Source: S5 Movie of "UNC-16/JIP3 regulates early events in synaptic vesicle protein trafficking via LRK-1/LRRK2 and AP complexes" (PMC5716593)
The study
The authors use C. elegans mutants and live imaging of fluorescently tagged proteins in neurons to ask what UNC-16, a JNK-signalling scaffold protein, does in the trafficking of synaptic vesicle proteins. They look at the carriers that transport these proteins along neuronal processes.

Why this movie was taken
It is part of the description of synaptic vesicle protein carriers in unc-16 mutants, here in a second neuron type and with a second marker. One panel, greyscale: live imaging of a neuronal process of the ASI sensory neuron in an L4 worm, genotype unc-16(tb109), which carries an early stop codon. The signal is SNB-1::GFP, a tagged transmembrane synaptic vesicle protein (synaptobrevin). There is no wild-type panel. For time-lapse imaging in general, worms were anaesthetised with levamisole and filmed on a spinning disc microscope. The file has 156 frames of 95 by 199 pixels; frame interval, total duration and scale are not stated for this movie, and the frames shown have no clock or scale bar.

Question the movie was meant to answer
What size and shape are the SNB-1::GFP-labelled compartments in this process, and do they move?

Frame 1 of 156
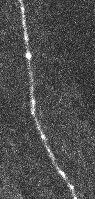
ASI is a head sensory neuron whose process carries synaptic vesicle proteins made in the cell body. SNB-1, synaptobrevin, spans the vesicle membrane, so its GFP tag follows membrane carriers rather than free cytoplasm. In C. elegans neurons generally, such proteins leave the Golgi in carriers that the kinesin-3 UNC-104 moves outward along microtubules, while dynein brings cargo back. UNC-16/JIP3 is known to link motors, cargo and JNK signalling, and other work finds that it helps keep Golgi enzymes out of these carriers and limits their size (PMC11081264). This worm carries an early stop in unc-16, so the movie asks what carriers form, and whether they move, when that scaffold is disrupted.

At this moment SNB-1 is spread unevenly along the process. One compact, rounded accumulation is the brightest, while others stretch along the axis, including one in the more oblique stretch about twice as long as wide. A smaller spot sits near the lower end. Fainter signal joins them, probably SNB-1 in the plasma membrane or in small carriers too close to resolve. The elongated signals could be single tubular compartments or rows of vesicles blurred together; one that travels as a unit would favour the first. A single frame cannot show which are mobile, and without wild type, abnormality cannot be judged here.

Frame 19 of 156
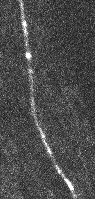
A long SNB-1 carrier enters this process from its lower end and sets off toward the bend, while small carriers run the other way. It is about three times longer than wide and keeps together as its whole body comes into view, which favours a single tubular compartment, although a tight row of vesicles remains possible. The short carrier in the oblique stretch travels down and meets it around frame 8, and signal then seems to leave on the far side, so the bright build-up there is probably two carriers overlapping, not one that reverses. A second small carrier follows the same path at two to three times the long carrier's speed. Opposite traffic is expected where kinesin and dynein share a process, but without knowing where the cell body lies I cannot call either direction anterograde.

The rounded cluster keeps its place and size, as does the small spot near the lower end that was there from the first frame, so tissue drift is not the cause. Above the cluster a small carrier arrives and stops, becoming a paused spot. Near the bend, part of the elongated signal creeps slowly toward the cluster. Some transport therefore persists in this unc-16 mutant; whether it is altered needs wild type.

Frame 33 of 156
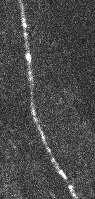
The long SNB-1 carrier keeps travelling up from the lower end toward the bend. It makes small shifts at first and a clearer advance later in the interval, while staying compact and elongated. That coherence supports a single tubular compartment, though a tight convoy of vesicles would look similar. Slight unevenness could reflect opposing motors or obstacles, but neither can be seen here, and a fixed spot that it overlaps blurs its outline.

As it withdraws, the small SNB-1 spot near the lower end comes clear of it, with a dim gap between them. That spot occupied the same place before the carrier reached it, so the carrier has moved past a parked compartment and has not divided to make one.

Small carriers use the same track in the opposite direction. One leaves the trailing side of the long carrier and exits at the lower end; another comes from above, reaches the rounded cluster near frame 25 and continues beyond it toward the bend. The cluster and the paused spot above it stay put, so passing carriers need not be captured there, and stationary and mobile compartments share this process.

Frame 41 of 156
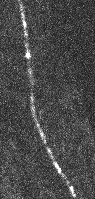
The long SNB-1 carrier keeps moving toward the bend, covering about its own length while staying nearly the same size. Neither the rounded cluster nor the spot above it shifts comparably, so tissue drift cannot explain the travel. A constant length over this distance favours one tubular compartment, though a convoy of vesicles moving at matched speed would look alike. A lasting stretch of the body is not evident; small changes in its outline are within the noise or come from a fixed spot it is crossing.

The smaller SNB-1 spot near the lower end does not follow, as expected of a compartment that was parked there before the carrier came by. A dim stretch between them lengthens.

Between the cluster and the bend, two small carriers meet near frame 34. The faster one has come past the cluster and keeps heading for the bend at roughly two and a half times the long carrier's pace; the other creeps slowly toward the cluster. They pass with little change in course, so traffic in both directions shares this stretch, presumably on the same microtubule bundle with different motors. Signal in the oblique stretch is too crowded to follow carrier by carrier.

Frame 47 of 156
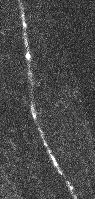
The long SNB-1 carrier keeps creeping toward the bend, shifting by less than its own length. A small bright spot becomes distinct at its trailing end and lies where a fixed SNB-1 spot was before the carrier arrived. It is therefore better read as a parked compartment being uncovered as the carrier withdraws than as a bulge or bud from it. The leading end runs almost continuously into fainter streaks ahead, making the carrier's exact length uncertain.

At the bend, diffuse SNB-1 signal condenses into a short streak that shifts step by step toward the lower end, opposite to the long carrier. It lies on the steady path of the small carrier that came past the cluster earlier, so it is probably that carrier crossing the hazy signal at the bend. Transport thus runs both ways at once here, as expected where kinesin and dynein share the microtubules.

The rounded cluster, the spot above it and the spot near the lower end barely move, so these compartments remain paused while their neighbours travel.

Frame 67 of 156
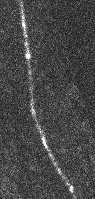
The long SNB-1 carrier and a small carrier coming the other way meet and appear to pass each other. The small streak leaves the bend in even steps, reaches the long carrier's leading end near frame 57, and from about frame 60 a similar streak continues from its trailing side toward the lower end. Its arrival and departure fit one vesicle passing alongside, so two cargoes can share this narrow process without blocking each other, perhaps on neighbouring microtubules. An exchange of vesicles within the overlap would look similar.

The long carrier itself continues toward the bend at a nearly even pace, perhaps a little slower in the first half. Its length varies only slightly, and the brief lengthening near the middle coincides with the overlap, so it need not mean that the membrane stretches. Its coherence favours a single compartment, while a tight convoy stays possible.

The rounded cluster and the spot near the lower end stay parked. Other small spots that the long carrier had covered show again in their old places behind it, so it passes over stationary SNB-1 without visibly collecting it.

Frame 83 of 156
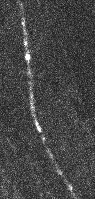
The long SNB-1 carrier keeps travelling toward the bend at a steady pace and an almost constant length, roughly a tenth of that length per frame. By the end a small SNB-1 spot lies just behind it, across a dim gap. SNB-1 was already concentrated at that place before the carrier reached it, so the spot is most simply a parked compartment uncovered as the carrier moves on; nothing here requires the tail to have pinched off. The total signal of the carrier does not drop as they separate, which also argues against fission. The main body stays compact and elongated, still favouring one compartment.

The small streak that met the long carrier runs on down the oblique stretch, reaches the parked lower-end spot around frame 75, and signal then appears to leave beyond it toward the edge of view. Small cargo can thus pass both a long moving carrier and a parked one.

The rounded cluster and lower-end spot remain in place. Just above the cluster, another SNB-1 spot appears midway and then holds position, probably a carrier pausing there.

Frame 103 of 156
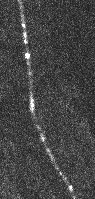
The long SNB-1 carrier enters the bend and passes into the straighter stretch beyond it in fairly steady steps, without a reversal. It stays coherent around the curve. By the end its signal looks slightly longer and patchier, but it is then crossing a stretch that already held hazy, stationary SNB-1, so the extra length may come from overlap and need not mean that a tubule is stretching or a convoy loosening.

The small SNB-1 spot behind it keeps its place as the gap widens, as expected of a compartment parked there before the carrier passed. It brightens late in the interval into a short streak, perhaps as small carriers gather at that site. Part of the fading and recovery along the process is focus, since all the stationary spots dim together around frames 92 to 95 and return in place.

The rounded cluster remains parked. Between the paused spots above it, SNB-1 signal fills in, probably small carriers accumulating there. These repeated pauses at the same places suggest local sites that hold membrane, while the long carrier passes such sites without stopping.

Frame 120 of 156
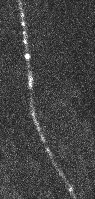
The long SNB-1 carrier clears the bend and travels toward the rounded cluster, a little faster than before, ending just short of it. Midway it looks like a long, beaded streak whose rear part stays near the bend. That rear part lies where hazy, stationary SNB-1 was present before the carrier came, and it is not clearly brighter after the carrier has gone. The apparent division is therefore best explained by the carrier drawing clear of signal that was already there. Its own length stays close to its earlier value and its total signal does not fall, so fission is not shown, although a small deposit within the haze cannot be excluded.

The carrier is a compact, elongated body by the end, still favouring a single tubular compartment over a convoy. Its front has just reached a small spot that has long been parked on its path, short of the cluster, so whether carrier and cluster interact is open.

Above the cluster, SNB-1 resolves into several separate spots at established pause sites, suggesting that small carriers there redistribute rather than fuse into one compartment. A faint small carrier enters from the upper end in the last few frames.

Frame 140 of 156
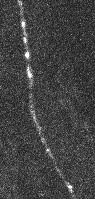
The long SNB-1 carrier stalls short of the rounded cluster until about frame 132, then resumes at its earlier pace and narrows the gap. This is its only clear halt so far, and its front rests against a small SNB-1 spot that had been parked there throughout. Contact with that compartment, or some local change in the track, could have stopped it, yet it has passed other parked spots freely, so the cause is unknown. During the stall its brightness regroups along its length while its ends hardly move, which a flexible tubule or a bunching convoy could both do.

Meanwhile a small carrier comes from the upper end, passes the paused spots in turn and goes through the rounded cluster near frame 130. The brief extensions of the cluster, first on the upper side and then toward the long carrier, are this vesicle arriving and leaving. It reaches the long carrier around frame 136, and its fate there cannot be resolved. The long carrier has already restarted by then, so the meeting did not release it.

A dim gap to the cluster persists, so fusion is not shown. The two spots nearest above the cluster run together, and the lower-end spot remains in place.

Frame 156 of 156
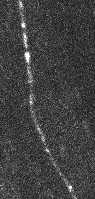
The long SNB-1 carrier reaches the parked cluster, and most of its signal ends up there. Its slender front touches the cluster around frame 147 while its rear lags, until the two form one nearly continuous streak; then the rear draws in. The cluster becomes larger and elongated along the process, gaining at least about three-fifths of the carrier's signal, a lower limit because the cluster's centre is saturated. The advance of a front followed by a shortening rear fits a flexible tubule pulled in, though vesicles piling up would look similar. Whether the membranes fused or the carrier merely docked alongside is below this resolution.

The streak seems to part near its rear, but the spot that remains there was parked at that place long before, with about the same brightness. Faint extra signal spreads behind it toward the bend, so a small part of the carrier may have been left; division of a tubule is not established.

The cluster therefore acts as a stopping place for this long carrier, although small carriers passed it earlier. Above it, one paused spot loosens into a streak while the upper one holds, as does the lower-end spot. This mutant process thus carries both compact, parked compartments and a long, mobile one; how unusual that is needs wild type.

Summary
In ASI, SNB-1 made in the cell body enters membrane carriers that, in C. elegans neurons generally, kinesin-3 and dynein move along microtubules. In this unc-16 mutant, mobile and parked carriers share one process. No clock is given, so times are frame numbers. A long SNB-1 carrier entered from the lower end in the first frames and was moving toward the bend by frame 19. It advanced at a nearly even pace through frames 41 and 67, was leaving the bend by 103, stalled short of the compact cluster from about 120 to 132, then went on. By 156 most of its signal had joined that cluster, which became longer along the process. The carrier's length changed little on the way and it never reversed. Small carriers ran the other way two to three times as fast, and at least one appeared to pass the long carrier. Parked spots stayed in place as it went by, so drift cannot explain the travel and those spots were not shed from it. The cell body is not visible, so neither direction can be called anterograde.

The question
The movie answers this largely, in relative terms. SNB-1 occupies compact, rounded compartments, such as the cluster and the lower-end spot; one long compartment about three times longer than wide; and small carriers. The long carrier moves about a tenth of its length per frame from frame 19 to 120, covering some ten times its own length, and reaches the cluster by 156. Small carriers also move, mostly toward the lower end, with a few creeping the other way, while the compact spots stay put. Travelling as a unit at constant length favours a single tubule, but a tight vesicle convoy remains possible. Absolute size and speed cannot be given without scale and frame interval. There is no wild type here; companion movies in another neuron, PLM, with another marker show small spots and thin tracks in wild type and a long moving compartment in unc-16, which fits but does not replace an ASI control.

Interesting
1. The long carrier is slower than the small ones and moves in the opposite direction. It may carry different motors, or meet more drag. Other work reports that synaptic vesicle protein carriers in unc-16 mutants no longer depend only on UNC-104 (PMC11081264). The speed difference is fairly certain, its cause is not. Filming the same carriers in unc-104 or dynein mutants, with the cell body in view, would test it.

2. Small carriers pass parked spots, the cluster (frames 25 and 130) and probably the long carrier (frames 57 to 60). Neighbouring microtubules may let cargo go by. Moderate confidence, since exchange of vesicles during overlap would look similar. Two-colour imaging or photoconverting one carrier before the meeting would separate passing from exchange.

3. The long carrier crosses several parked spots freely, yet stalls at one (120 to 132) and ends at the cluster. Spots also recur at the same places. These may be capture sites, such as microtubule ends or nascent release sites. Arrival is fairly certain, fusion is not. Microtubule, active-zone or endosome markers, and photobleaching the cluster before arrival, would help.

